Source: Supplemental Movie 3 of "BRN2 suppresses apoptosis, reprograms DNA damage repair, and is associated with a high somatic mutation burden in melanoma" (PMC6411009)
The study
The authors ask whether BRN2 (POU3F2), a POU domain transcription factor expressed in melanoma, has any part in how cells respond to DNA damage. One approach is to damage DNA in a small part of the nucleus with a laser and film fluorescently tagged BRN2 in living cells.

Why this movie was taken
It shows wild-type BRN2 tagged with mCherry, transiently expressed in human U-2 OS osteosarcoma cells, which have no BRN2 of their own. It is paired with a movie of a mutant version. Two side-by-side panels show the same field: red (right) is mCherry-BRN2; blue (left) is not labelled but is probably the Hoechst 33342 DNA stain. A 750 nm multiphoton laser irradiates a stripe; its position is not marked in the first or last frame. Confocal images every 10 s, from 30 s before to 420 s after irradiation; the printed clock runs from -00:30 to 07:00 min, so irradiation is at about 00:00. No scale bar is seen in these frames.

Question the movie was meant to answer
Does the distribution of mCherry-BRN2 in the nucleus change after laser microirradiation, and if so where and when?

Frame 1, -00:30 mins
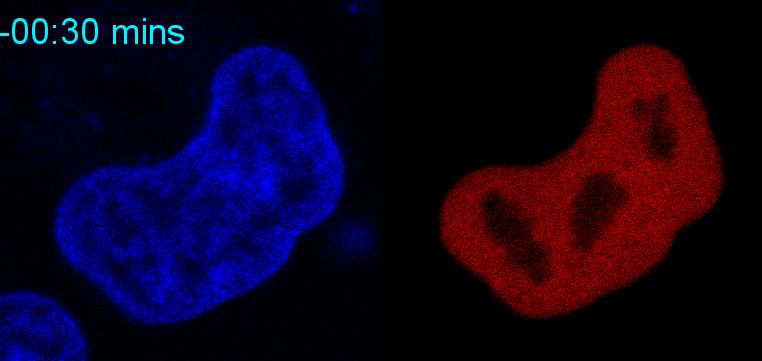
BRN2 is a transcription factor whose POU-specific domain and POU homeodomain together grip octamer-like DNA sequences. Such factors typically bind a site for seconds, then diffuse through the nucleoplasm and bind again, so the pool can redistribute quickly if new binding sites appear. U-2 OS cells make no BRN2 of their own, so the signal here reports only the introduced mCherry-BRN2. The neighbouring nucleus, seen only with the DNA stain, apparently did not take up or express the construct.

Half a minute before irradiation, this nucleus is at baseline. BRN2 is confined to the nucleus, with no detectable cytoplasmic pool, as expected from efficient nuclear import. It fills the nucleoplasm almost evenly and does not copy the patchy chromatin in the probable Hoechst channel, which suggests a large mobile or diffusely bound pool. It is depleted from three irregular regions that are probably nucleoli, where DNA staining also tends to be weak. No stripe or focus of BRN2 is present.

The laser will break and otherwise damage DNA along a stripe, probably helped by Hoechst absorbing two photons. In other work, PARP1 and its poly(ADP-ribose) chains recruit proteins to such lesions within seconds. The test is whether BRN2 gathers there, leaves, or ignores the damage.

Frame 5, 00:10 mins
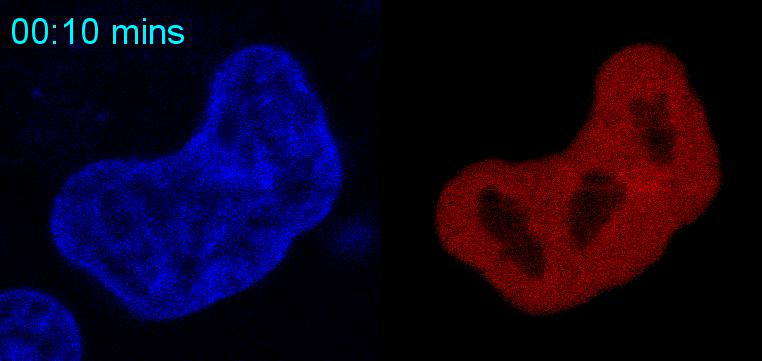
BRN2 is already gathering at damaged chromatin within 10 seconds of irradiation. Through 00:00 its distribution stays at baseline, but at 00:10 a narrow, straight enrichment lies beside the central nucleolus, roughly 15-20% above the nucleoplasm on either side, with a weaker patch near the nuclear edge in the same line. A weak band at the same level crosses the top of the central nucleolus, where BRN2 was depleted before.

The DNA stain identifies this line as the laser path: at 00:10 a thin strip of stain dims along it, and the dense DNA patch beside the nucleolus is suddenly cut off with a straight edge. Loss this abrupt is probably mostly Hoechst bleaching by the laser. BRN2 rises where the stain falls, so the enrichment does not simply follow DNA density.

New protein synthesis is far too slow, so mobile BRN2 is probably being captured from the nucleoplasm. The speed would fit PARP1-dependent recruitment, Ku-associated binding, or DNA sites exposed by chromatin loosening; this movie cannot separate them. Nuclear shape is essentially unchanged.

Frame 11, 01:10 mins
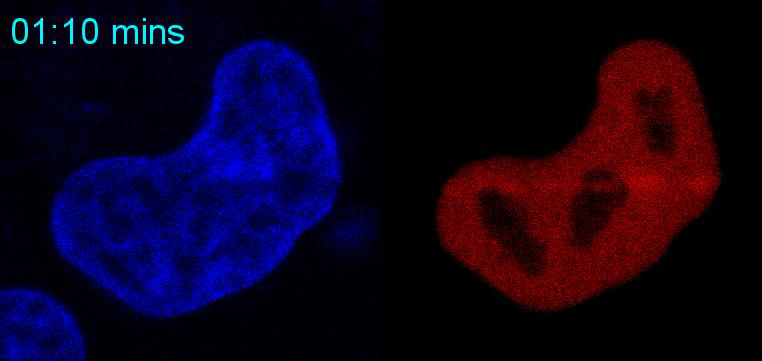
BRN2 is accumulating along the whole laser-damaged track. Between 00:20 and 01:10 the enrichment grows into a narrow, straight band that runs from one nuclear edge to the other: about 25% above the flanking nucleoplasm between the central nucleolus and the nearby edge, stronger close to that edge, and around 20% above it in the opposite lobe, where it was hardly detectable at 00:10. The band coincides with the strip of dimmed DNA stain, so it marks the irradiated line. Only about 2% of the nuclear BRN2 is held there, which is why the rest of the nucleoplasm shows no obvious depletion; repeated binding and release that favours retention would explain this.

The band also cuts across the central nucleolus and separates a small cap. By about 01:00 BRN2 in this bridge is as bright as in ordinary nucleoplasm, while the rest of that nucleolus and the other two remain depleted. Damaged rDNA or locally disrupted nucleolar structure could explain this.

The DNA-stain strip widens somewhat after the laser is off, mainly beside the dense patch, which bleaching alone does not readily explain; chromatin loosening is possible. In other work, PARP1 itself peaks at such damage at about one minute (PMC6284507), so BRN2's rise fits PARP1-dependent recruitment but does not prove it.

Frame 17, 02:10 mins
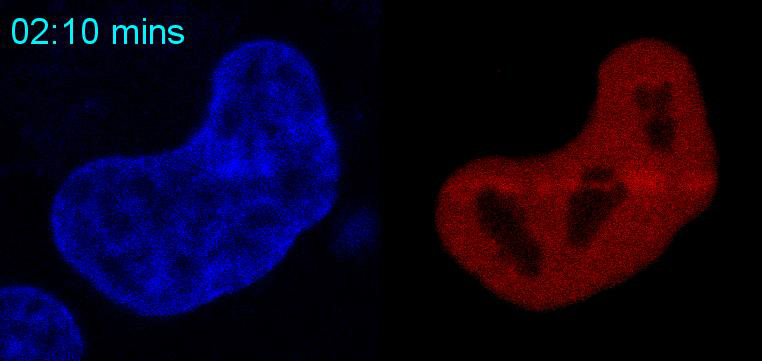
BRN2 recruitment has moved from build-up to maintenance. The damage track stays enriched through 02:10, with little clear gain since about 01:20, so capture and release are probably close to balanced. The whole nucleus dims slightly, most likely from mCherry bleaching, so the contrast between track and nucleoplasm is a better guide than brightness, and it is retained on both sides of the central nucleolus and into the opposite lobe.

The band looks a little broader and softer beside the central nucleolus by 02:00-02:10. In other work, PARP1-driven chromatin relaxation widens laser tracks over the first minutes; that could apply here, but the change is still close to the noise. BRN2 still bridges the central nucleolus at full nucleoplasmic level while the other two nucleoli stay depleted, so that local breach persists.

The DNA stain shows no recovery along the track, and the dense patch keeps its straight edge. Where the track meets the nearby nuclear edge, the rounded outline is starting to flatten. Persistence at two minutes means BRN2's response is more than a brief pulse, but does not identify what holds it there.

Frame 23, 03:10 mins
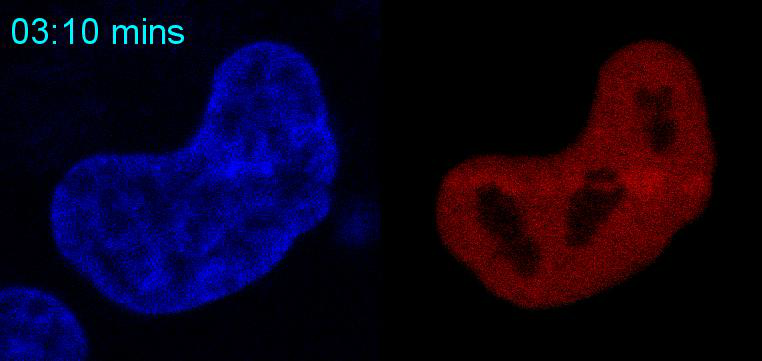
BRN2 remains firmly on the damage track three minutes after irradiation, and the track is widening rather than emptying. Relative to the flanking nucleoplasm the excess is unchanged between 02:20 and 03:10, about 25-30% beside the central nucleolus and about 20% in the opposite lobe, while the band beside the nucleolus has become roughly a fifth wider than at one to two minutes. That spread gives the softer look. It would fit damaged chromatin relaxing and carrying or exposing binding sites over a larger area. In other work, another DNA-binding protein, ZNF384, reaches multiphoton tracks in U2OS cells within a minute and stays for at least three, because PARP-driven chromatin relaxation makes DNA accessible (PMC8589989). BRN2 could behave in the same way, but chromatin spreading is not measured directly here.

BRN2 still bridges the central nucleolus at about nucleoplasmic brightness, so the local breach has not begun to close. The dense DNA patch keeps its straight edge. Where the track meets the nuclear edge, the DNA-stained outline is slightly indented by 03:10 and the BRN2 outline has lost its bulge, possibly from a local chromatin or envelope change, or simply nuclear movement.

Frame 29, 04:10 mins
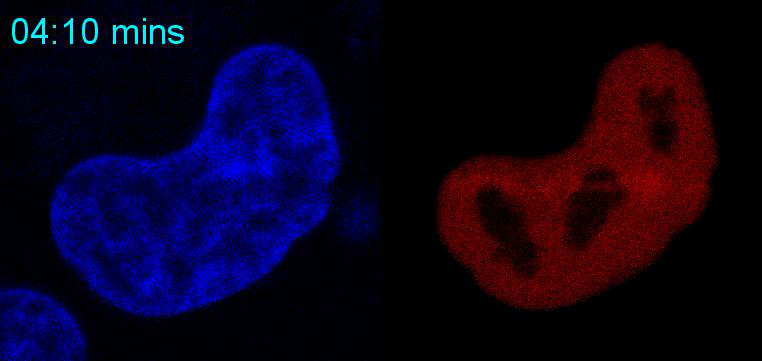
BRN2 is still held on the damage track at four minutes, with at most a slight local loss. Beside the central nucleolus the band's peak falls a little while it stays wide, so it reads as a soft patch grading into the nucleoplasm; in the opposite lobe the excess does not change. The whole nucleus has dimmed further, probably from mCherry bleaching, which affects track and surroundings alike and is not release.

A small loss at the most heavily loaded part of the track, with the rest steady, would fit BRN2 molecules still exchanging on binding sites that are spreading and slightly shrinking in number. Gradual poly(ADP-ribose) removal or chromatin relaxation could each contribute, and the movie cannot separate them.

BRN2 still bridges the central nucleolus below its small cap, but the bridge now falls to about 90% of nucleoplasmic brightness, a first hint that BRN2 is being excluded again there. The dense DNA patch keeps its straight edge. The edge notch is now seen in the BRN2 outline as well as in the DNA stain, so the nuclear margin really dips inward where the track meets it; a loss of stain at the rim alone would not produce this. Its cause remains unclear.

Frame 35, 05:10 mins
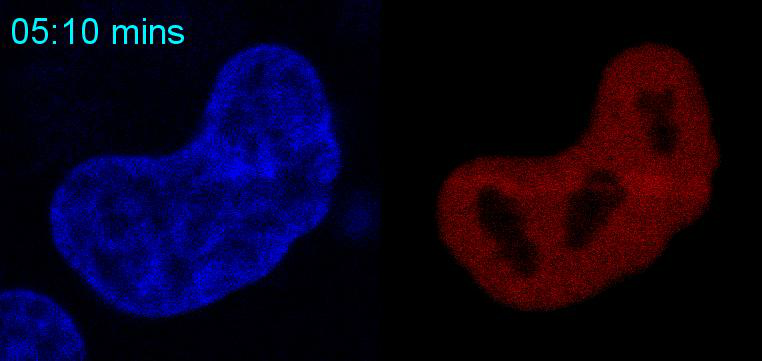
BRN2 is still retained on the damage track five minutes after irradiation, with no clear net loss over this minute. The enrichment varies from frame to frame, but averages about 25% above the flanks beside the central nucleolus and about 20% in the opposite lobe, so any further loss must be slow.

Lasting enrichment suggests that binding sites are persisting or being renewed while individual BRN2 molecules probably come and go; imaging without photobleaching of the track cannot show that exchange. If poly(ADP-ribose) is mostly removed within minutes, as in other work, then residual chains, altered chromatin or another repair-site partner could be holding BRN2.

The nucleolus behaves differently. BRN2's bridge across the central nucleolus fades from nearly 90% to about 75% of nucleoplasmic brightness between 04:10 and 05:10, while the track just outside it holds. Nucleolar exclusion is therefore returning: the nucleolar material may be closing over the gap, or BRN2 may be losing its binding sites there. A small focus change could exaggerate the loss, but the gradual course makes a single-frame flicker unlikely. The DNA-stain strip has not recovered, and the nuclear-edge notch persists.

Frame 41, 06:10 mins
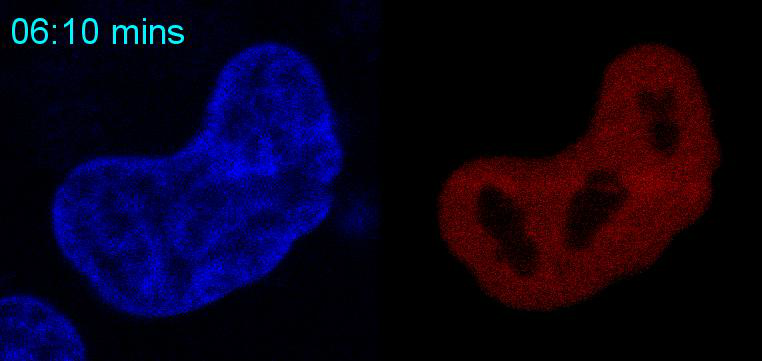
BRN2 is still enriched on the damage track six minutes after irradiation, and its hold is steady. The band looks fainter mainly because mCherry across the whole nucleus is bleaching; relative to its flanks it stays about 22-29% above them beside the central nucleolus and about 20-25% in the opposite lobe, with no downward trend between 05:20 and 06:10. It remains wide and soft, as expected if the binding sites have spread with the damaged chromatin.

A stable excess means capture and release are again close to balanced. That would fit BRN2 exchanging with sites on altered chromatin or on lasting repair partners better than with a signal that is fading fast, but neither is measured here.

BRN2 forms only a thin, faint bridge under the cap of the central nucleolus. The bridge drops a little further by 05:30, to about two thirds of nucleoplasmic brightness, and then stops fading, so exclusion there is partly restored and the cap is no longer sharply cut off. The nuclear-edge notch is now at about its deepest. The dense DNA patch keeps its straight edge, so nucleolar recovery is occurring without visible restoration of the DNA-stain pattern.

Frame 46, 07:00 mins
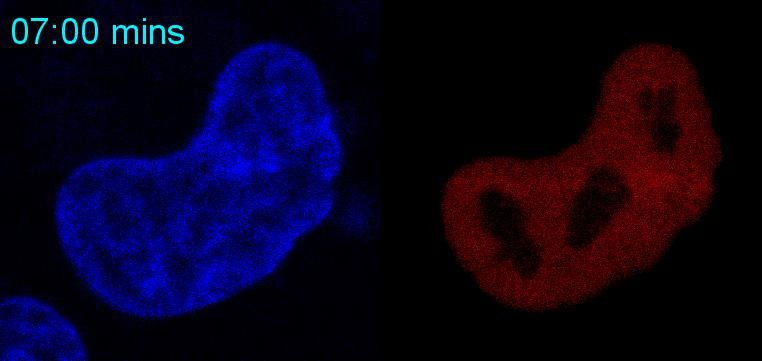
BRN2 is still enriched on the damage track when recording ends at seven minutes, so release is far from complete. Through 06:40 the excess is as large as in the previous minute. In the last two frames it drops to about 15% beside the central nucleolus but stays near 20% elsewhere along the track, which is too brief and local to count as release; the dimming mCherry signal also adds noise.

BRN2's bridge across the central nucleolus stays at about two thirds of nucleoplasmic brightness through 06:50 and is barely discernible at 07:00. Partial return of nucleolar exclusion is established over the preceding frames; the last step rests on a single frame and could be a slight focus shift. The DNA patch still ends near the track, and the nuclear-edge notch persists.

Overall, a small share of BRN2 gathers within 10 seconds along a track crossing the whole nucleus, builds over one to two minutes, then persists in a wider band, with a modest decline beside the central nucleolus by about five minutes and little elsewhere. Early capture fits PARP1-dependent recruitment, with later retention on changed chromatin or repair partners, but this movie tests neither, nor whether BRN2 affects repair.

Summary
BRN2 is a DNA-binding transcription factor that probably exchanges rapidly between nucleoplasm and chromatin, so a mobile pool can be captured wherever new binding sites appear. Before irradiation (-00:30 to 00:00), mCherry-BRN2 fills the nucleoplasm almost evenly and is depleted from three probable nucleoli. At 00:10 it is already enriched by roughly 15-20% beside the central nucleolus, and by 00:40 to 01:10 a straight, narrow band crosses the whole nucleus, along a strip where the DNA stain dims at irradiation. Accumulation levels off between about 01:20 and 02:00. The band then widens and softens by about a fifth to a third beside the nucleolus, loses perhaps a fifth of its excess there by about 05:00, and is otherwise steady to the end, while the whole nucleus dims, probably from mCherry bleaching. Only about 2% of nuclear BRN2 is held. BRN2 also bridges the central nucleolus, reaching nucleoplasmic brightness by 01:00 and falling to about two thirds of it by 05:30. The course resembles ZNF384, another DNA-binding protein that is retained where PARP1 activity loosens damaged chromatin (PMC8589989), but this movie does not test that mechanism.

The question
Yes: BRN2 redistributes to a stripe. It is absent through 00:00, present at 00:10, clear across both lobes from about 00:40, near its peak at 01:20 to 02:00, and still there at 07:00. Although the irradiated line is not drawn, the strip of dimmed DNA stain that appears with it locates the laser path, so whether, where and when are all answered for this nucleus. How fast BRN2 leaves is not, because seven minutes shows little release. The paired movies point to mechanism without settling it: the one mutant N406A nucleus gains a band of only about 7-12%, and GFP-BRN2 under PARP inhibitor gains much less on its tracks than in the solvent control, although their DNA-stain stripes are comparable. These are a few cells. There is no mCherry-only control here, and nothing shows an effect on repair.

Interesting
1. BRN2 enters the central nucleolus along the track, and about half of this gain is reversed between roughly 03:20 and 05:30 while the track beside it holds. Damage may locally disrupt nucleolar organisation or expose rDNA that BRN2 binds, and the nucleolus may then re-form. The entry is clear and the partial closure is gradual, although focus drift could contribute. Image a nucleolar marker with BRN2 and mCherry alone, in z-stacks.

2. The nuclear edge flattens and then becomes notched where the track meets it, first in the DNA stain and by about 03:40 in the BRN2 outline; it deepens until about 06:00 and remains at 07:00. Local chromatin change or lamina damage could deform the envelope. The notch is clear, its cause unknown. Film a lamin marker and a nuclear-import reporter, with unirradiated and lower-power controls.

3. BRN2 enrichment is uneven along the track, stronger beside the central nucleolus and, early on, near the adjacent edge than in the opposite lobe, where it also builds later. Local chromatin or BRN2 binding sites could favour capture, but uneven laser dose or focus is equally plausible. I am fairly sure of the difference. Compare BRN2 with a poly(ADP-ribose) sensor and γH2AX along the same tracks, with and without PARP inhibitor.

